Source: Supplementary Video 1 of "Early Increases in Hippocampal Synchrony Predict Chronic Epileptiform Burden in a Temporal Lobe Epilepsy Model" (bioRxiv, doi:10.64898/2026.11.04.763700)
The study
The authors give mice pilocarpine, which induces status epilepticus, and follow the same animals for 16 weeks with two-photon calcium imaging of hippocampal CA1 and repeated 24-hour EEG recordings.

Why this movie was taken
To compare spontaneous activity in one CA1 region across the course of the disease model. Thy1-jRGECO1a mice express a red calcium indicator, mainly in excitatory neurons; it is shown here in greyscale, brighter when calcium rises. The mouse is awake, head-fixed and free to walk on a treadmill, imaged through a window over the hippocampus. Six panels show the same field in separate sessions. Top: baseline, 1 day and 3 days after pilocarpine (the last two labelled acute phase). Bottom: 6 weeks (latent phase), 7 and 13 weeks (chronic phase). Recorded at 30 frames per second, 3-frame running average. The printed clock runs from 0.17 to 79.90 s and is time within each recording. Field 600 × 600 µm; scale bar 100 µm.

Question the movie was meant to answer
Does the spontaneous activity of CA1 neurons, in single cells and across the field, differ between baseline and the sessions after pilocarpine, and if so, how and in which sessions?

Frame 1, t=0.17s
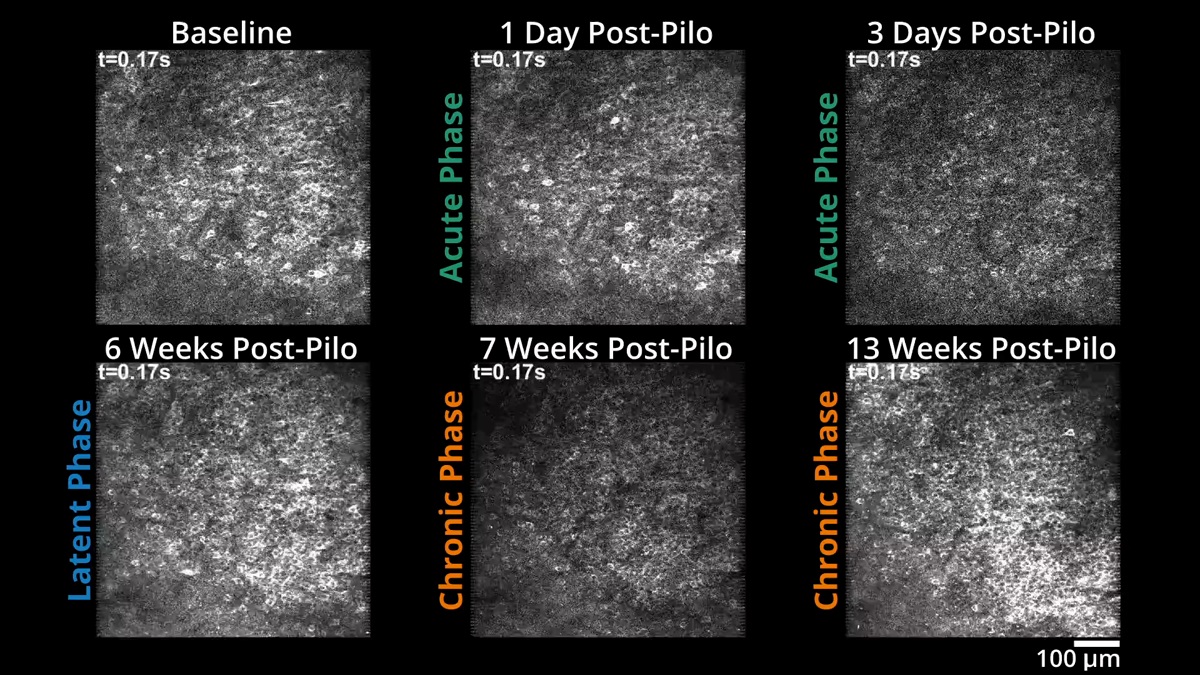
CA1 pyramidal neurons, the main excitatory output cells of the hippocampus, lie packed in a thin sheet viewed here through the window. jRGECO1a fills their cytoplasm but is largely kept out of the nucleus, so many somata appear as small rings, with finer processes probably forming the haze at the sheet's margins. Each burst of action potentials opens voltage-gated calcium channels and brightens the soma for a few hundred milliseconds or longer. In healthy CA1, inhibitory interneurons keep firing sparse, so at any moment few cells should be active. Pilocarpine drives muscarinic receptors until seizures sustain themselves; in other work, cell loss, inflammation and rewiring follow, and spontaneous seizures emerge weeks later. The recordings test how firing and its coordination change along that course.

At this instant no session shows a field-wide calcium surge. At baseline and day 1, scattered somata outshine their neighbours, consistent with sparse activity or simply high resting indicator. At day 3 the cells are dim and barely above noise, perhaps from quieter neurons, but also from a cloudier window or shifted focus. Ringed somata remain abundant at 6, 7 and 13 weeks, so the layer has not been emptied. Resting brightness cannot rank activity between sessions; changes over time within each will.

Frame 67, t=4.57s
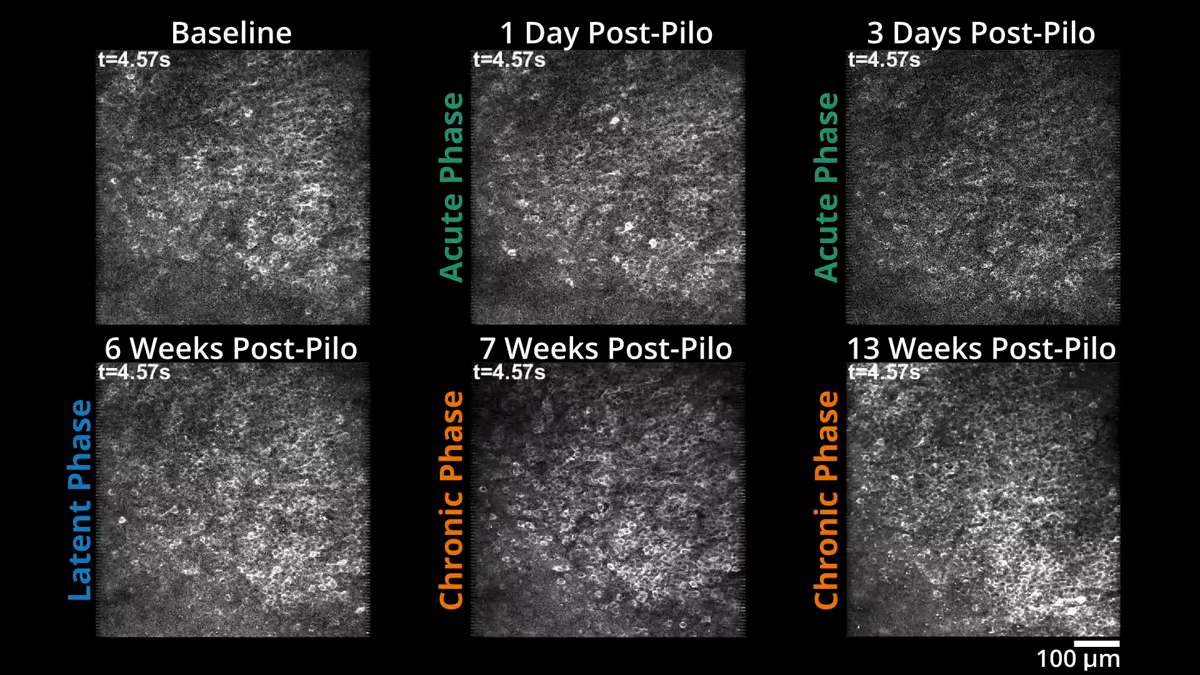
At 7 weeks, the CA1 network discharges almost as one, twice within 3.2 s. A smaller population rise comes first (about 0.30–0.57 s, and again at 3.37–3.64 s), and within about 0.7 s a full burst follows, peaking at 0.97 and 4.17 s. In each full burst calcium climbs to nearly 3.5 times the resting level in somata and neuropil across the whole field. The somata still raised at 4.57 s are the tail of the second one. Half-width is about 0.4 s. The indicator itself needs 110–180 ms to fall by half in Thy1 mice (PMC6181368), so the firing is probably briefer still, more like an interictal discharge than a sustained seizure, though without simultaneous EEG that is a guess. Probably recurrent excitation, or a strong volley from CA3, outruns weakened inhibition, and the involved neuropil suggests that dendrites and axons join in.

No comparable surge appears elsewhere. At baseline a scattered ensemble co-activates around 3.10 s, when about a third of the measured somata brighten by more than a quarter, and a similar one fires at 6 weeks around 3.90 s. At day 1 different individual somata brighten and fade, while one persistently bright cell may simply hold high resting calcium or indicator. Day 3 remains dim without clear transients.

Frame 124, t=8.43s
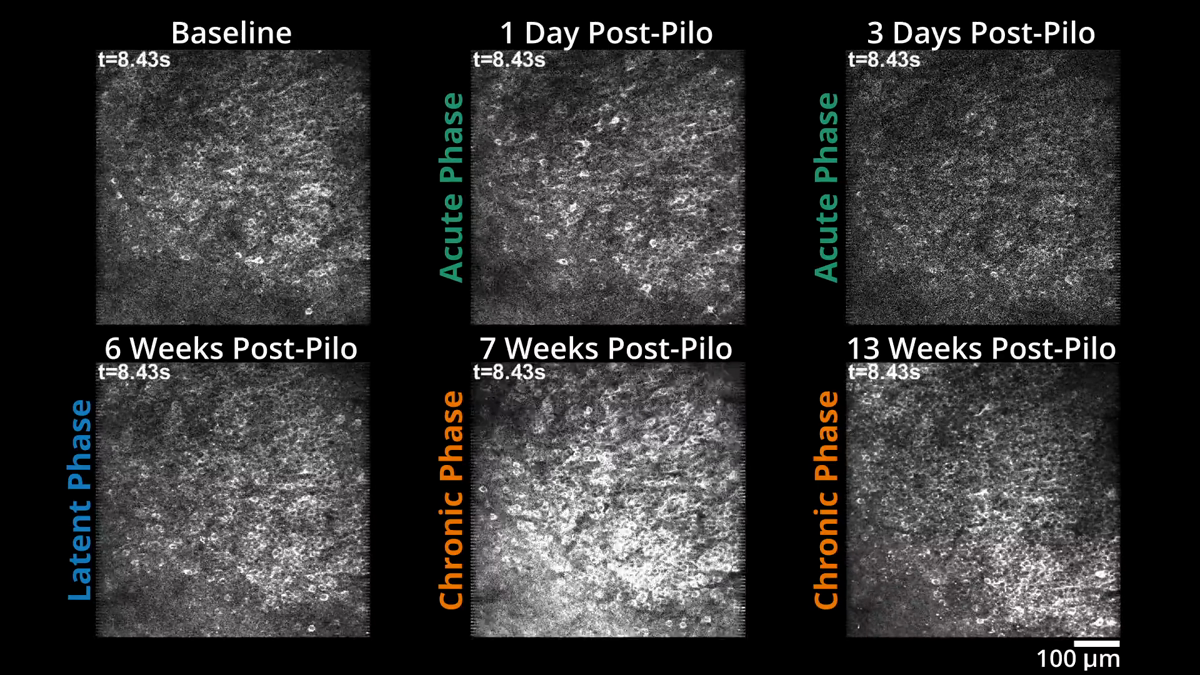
The 7-week network discharges together again, as strongly as before. Calcium from the 4.17 s burst drains, and pyramidal cells then rest near their dimmest until about 8.0 s, apart from a few cells that fire alone around 6.8–7.1 s. By 8.17 s calcium has jumped in somata and neuropil across the field, peaking at 8.30 s. The quiet gaps are therefore not a failure of single cells to fire. Probably the synchronous burst leaves behind potassium-driven afterhyperpolarization, inhibition or transmitter depletion, and the next burst starts as these recover. Three full bursts, 3.2 and 4.1 s apart, are too few to call rhythmic.

The day 3 network discharges too. Nearly all its somata brighten together at 5.23 s, about 1.5-fold across the field, and fade by 5.6 s, with a weaker rise at 7.63 s. A fast rise, a slower fall and no displacement of the cells make this population activity rather than a focus shift. At baseline a scattered ensemble co-activates around 5.4 s, day 1 shows changing individual cells, and 6 and 13 weeks show no field-wide surge.

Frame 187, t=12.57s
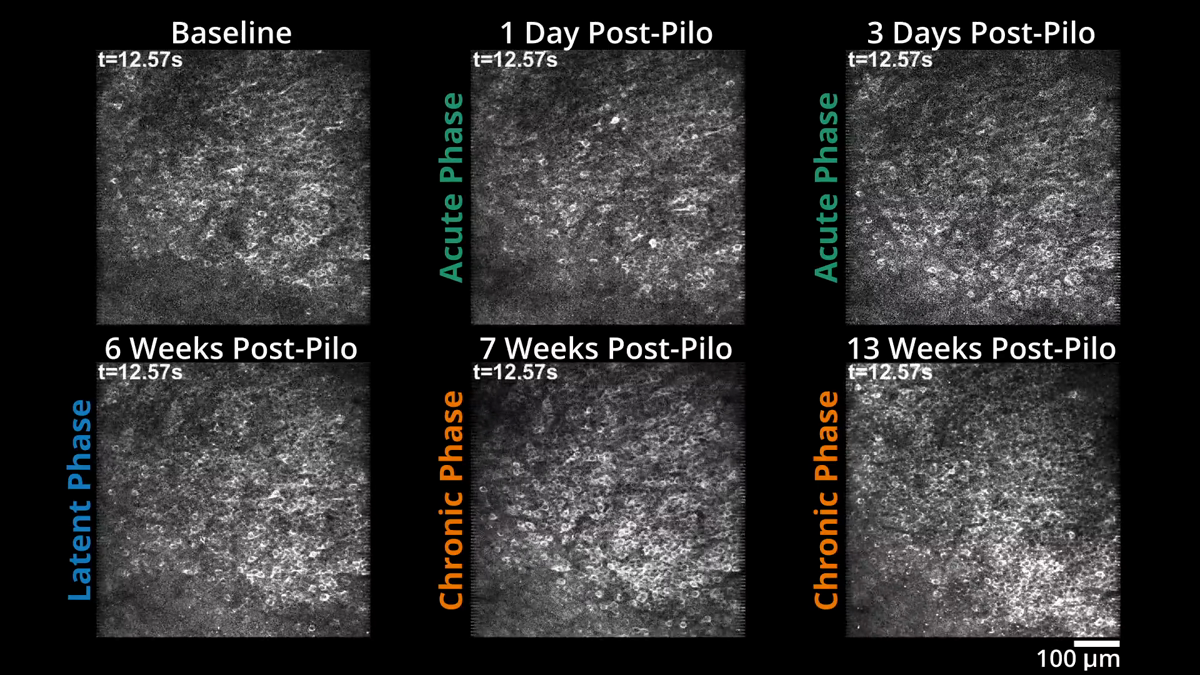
By day 3 after pilocarpine, the CA1 network discharges strongly as a population. At 9.10 s calcium has surged about 2.4-fold in somata and neuropil across the whole field, and by 9.77 s most of it has cleared, leaving some cells still raised. The layer then stays quiet until at least 11.90 s before many somata begin to brighten together at 12.57 s. The dim rest between events probably reflects quiet neurons plus display scaling set by the bright surges. This early after status epilepticus, acute loss of inhibition could favour such bursts before slower rewiring has matured.

At 7 weeks the 8.30 s surge is largely gone by 9.10 s and the layer rests until about 12.1 s. A full burst then peaks at 12.30 s, as strong as the earlier ones, and its tail is what remains at 12.57 s. The last two intervals are 4.1 and 4.0 s, which strengthens the case for recovery-limited bursting. Baseline, day 1, 6 and 13 weeks show only scattered, changing cells.

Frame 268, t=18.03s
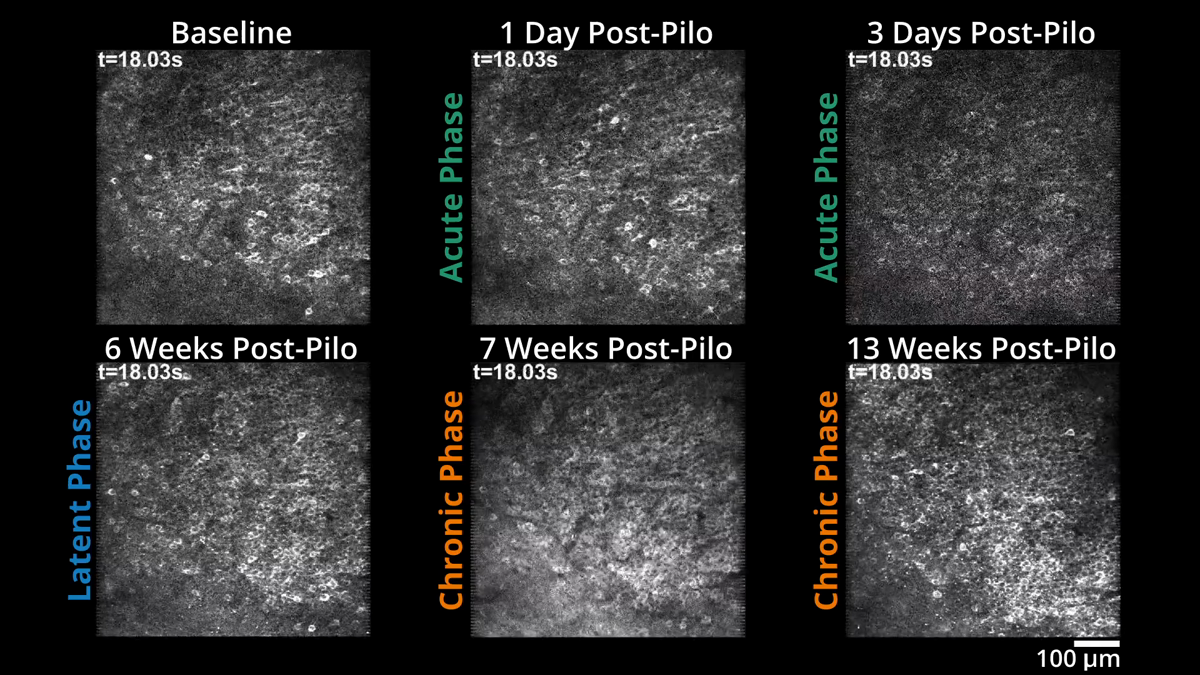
At day 3, the CA1 population discharges in a rapid cluster. Most somata and their neuropil brighten at 12.70, 13.37 and 13.77 s, with calcium falling back only partly in between, and again at 15.50 s before the layer goes quiet. Full recovery between bursts is therefore not needed for re-ignition here, probably because depleted inhibition lets closely spaced volleys each recruit the layer.

The 7-week network is slower. Somatic calcium from its last burst drains by 13.50 s and the layer stays quiet through 15.23 s. A smaller population event, about 1.7-fold, then lifts nearly all somata at 16.17 s and fades by 17.10 s. At 18.03 s the whole field is surging again, about 5.7 s after the last full burst but only 2 s after the small one. This weakens a fixed 4 s recovery; discharge size and incoming drive probably also shape the interval. Neuropil calcium is so high at 18.03 s that somatic rings blur into it.

At baseline a scattered ensemble co-activates briefly around 13.77 s, when nearly a third of measured somata brighten by more than a quarter, and at 6 weeks a changing subset brightens at 15.23 and 17.10 s. Neither recruits the whole layer. Day 1 and 13 weeks show only scattered changes.

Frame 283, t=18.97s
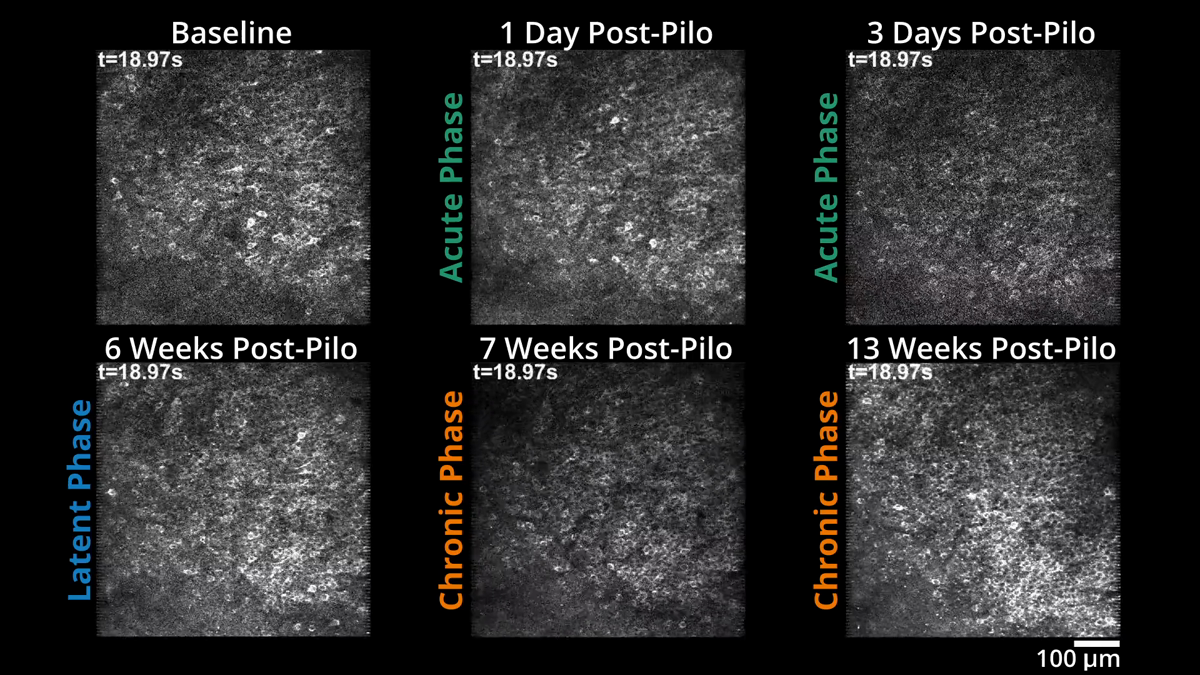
At 7 weeks, the CA1 population fires a single compact burst and recovers within a second. The blurred neuropil at 18.03 s was only the leading edge: by 18.17 s calcium has surged through neuropil and somata across the field, rising in step in both, and it stays high at 18.30 s. By 18.43 s the cell-poor neuropil has dropped to little more than a third of its peak, leaving hundreds of ringed somata standing out, and these fade more slowly until the layer is dim at 18.97 s. Thin dendrites and axons, with more membrane per volume, probably clear calcium faster than cell bodies, though synaptic input may also simply end before somatic firing does. So abrupt a start suggests a synchronous synaptic volley rather than slow recruitment.

At 13 weeks, individual cells keep changing while the field as a whole stays level. At baseline, a few separate somata brighten while others fade; day 1, day 3 and 6 weeks show no surge.

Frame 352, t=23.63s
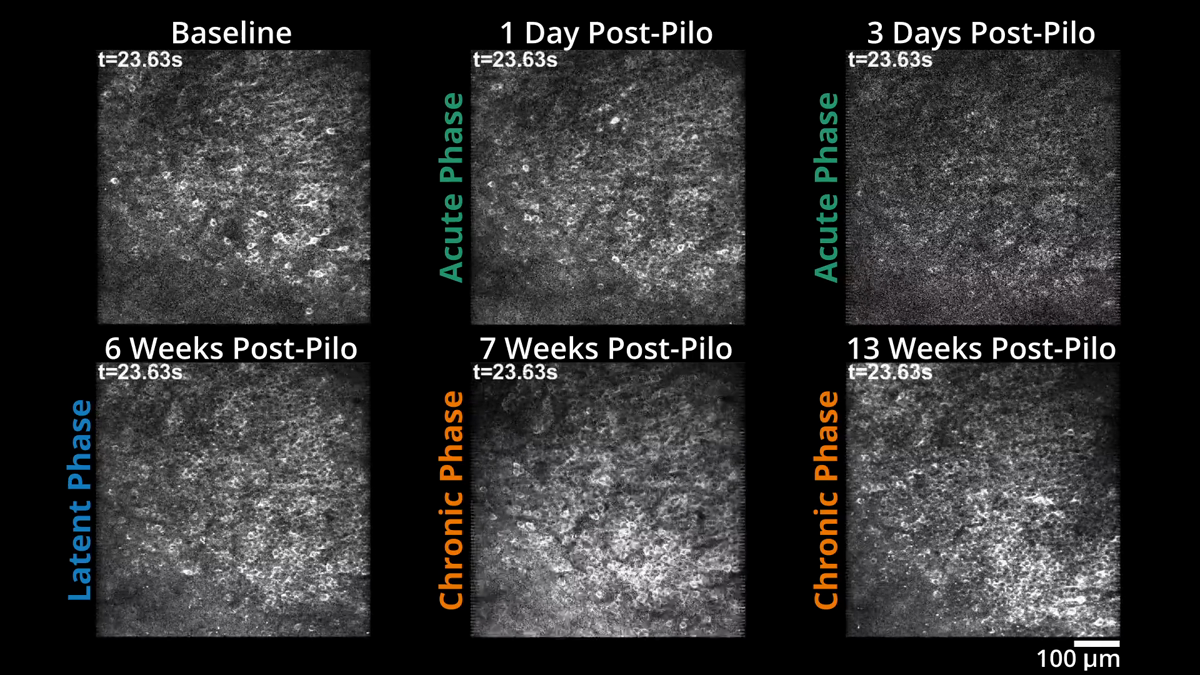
At day 3, the CA1 population discharges twice in quick succession, then falls silent. Calcium surges in somata and neuropil across the field at 19.90 s, drops by 20.43 s, surges again at 21.37 s and is gone by 22.03 s. The network can therefore reignite within about 1.5 s, as in its earlier cluster, so refractoriness alone cannot explain its longer pauses; fluctuating drive, perhaps from CA3, probably also sets when it fires.

At 7 weeks, pyramidal cells stay quiet until at least 22.83 s, apart from one or two cells firing at about 22.0–22.4 s that do not recruit the rest. By 23.63 s the whole field is surging again, about 5.5 s after the last burst, so bursts sometimes come later than the 4 s seen at first.

At baseline, individual firing becomes denser from about 21.8 s: roughly a tenth of measured somata are strongly raised at any moment, in changing membership, without a field-wide rise. The intact circuit can thus raise its activity without synchronizing. Day 1 shows changing individual cells, and 6 and 13 weeks show no surge.

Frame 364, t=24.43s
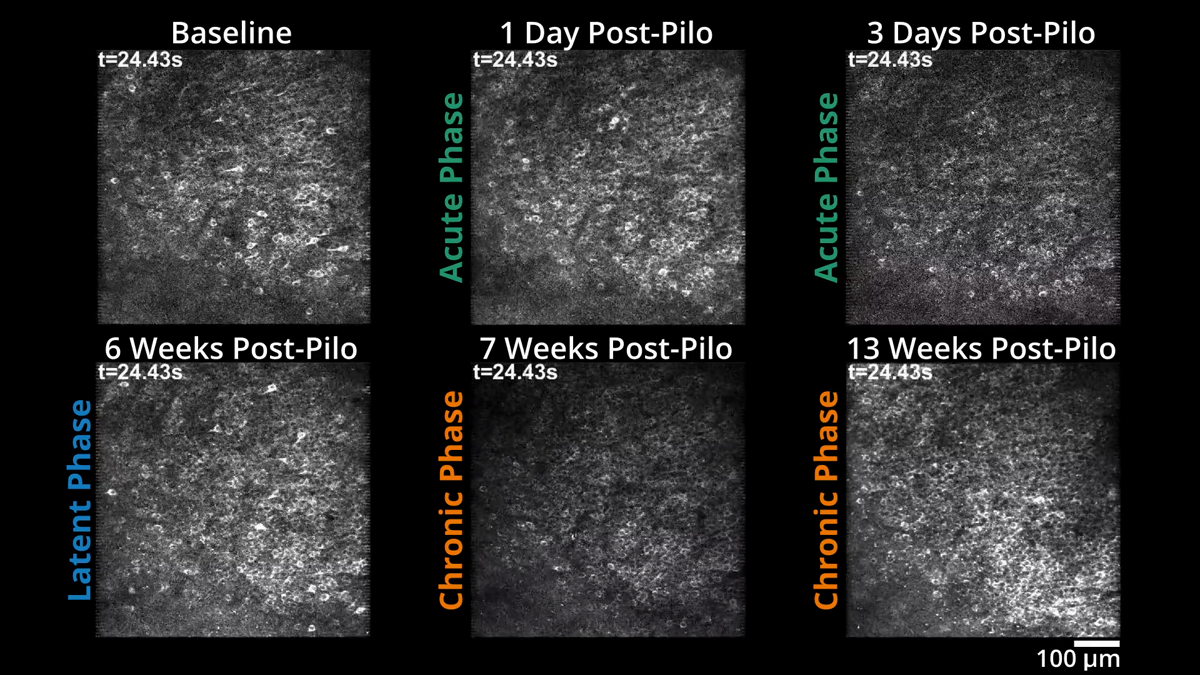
At day 3 the CA1 population fires a brief burst that is over almost as soon as it starts. Calcium is low at 23.63 s, high in somata and neuropil across the field at 23.90 s, and mostly cleared by 24.17 s, when a subset of somata is still raised. So fast a cycle, close to the indicator's own decay, fits one short volley rather than sustained seizure firing.

At 7 weeks, the burst peaks at 23.77 s at about 2.4 times rest, weaker than the earlier full bursts although every measured soma joins in. So burst size can vary without loss of recruitment. It winds down in the earlier order: neuropil falls by 23.90 s while somata stand out, then these dim through 24.43 s, which again supports faster calcium clearance from thin processes.

At 6 weeks, about a dozen scattered cells, some with visible processes, light up together between 23.90 and 24.17 s, while most neighbours change little. Baseline remains in its denser spell, with twenty or more strongly active cells at a time, so the 6-week co-activation stays within what the intact circuit does, perhaps a normal ensemble or sharp-wave event. Day 1 shows a similar handful, and 13 weeks shows no clear burst.

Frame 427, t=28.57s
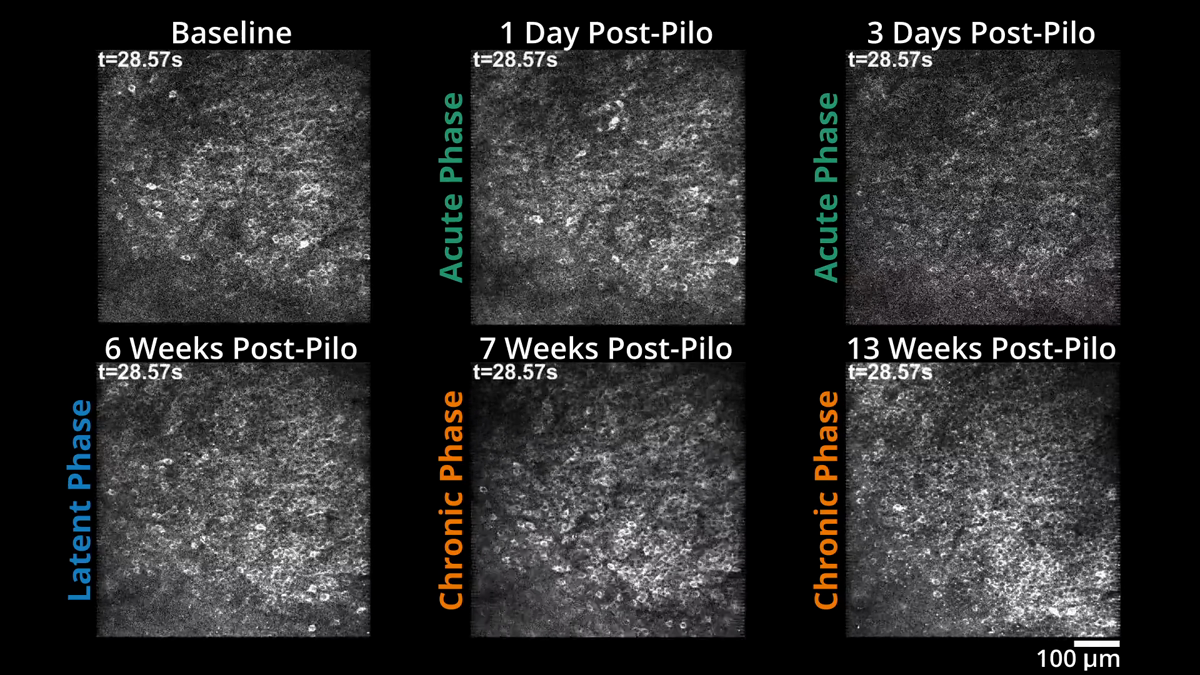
At 7 weeks, the CA1 network discharges twice more, 2.5 s apart and at different strengths. Pyramidal cells are quiet at 25.10 s, rise with their neuropil to about 1.8 times rest at 25.77 s, and are mostly back by 26.43 s. They stay low until about 28.0 s, then burst at full strength, peaking at 28.30 s; the ringed somata at 28.57 s are its tail. Large bursts so far come 3.2–5.9 s apart with smaller ones falling between them, so the network is loosely periodic rather than clock-like, as expected if recovery and fluctuating input together set the timing.

The day 3 network fires one moderate burst at 25.37 s, about 1.4-fold, which brightens nearly all its somata and clears within about 0.4 s; it then stays quiet.

At 6 weeks, the co-active cells fade by 26.43 s, and other cells brighten at 27.90 s, so that event stayed local. Baseline neurons also exchange places, while at day 1 several separate cells, including neighbours of the persistently bright one, brighten by 28.57 s. At 13 weeks, a modest, scattered co-activation around 25.7 s involves about an eighth of measured somata, without a field-wide surge.

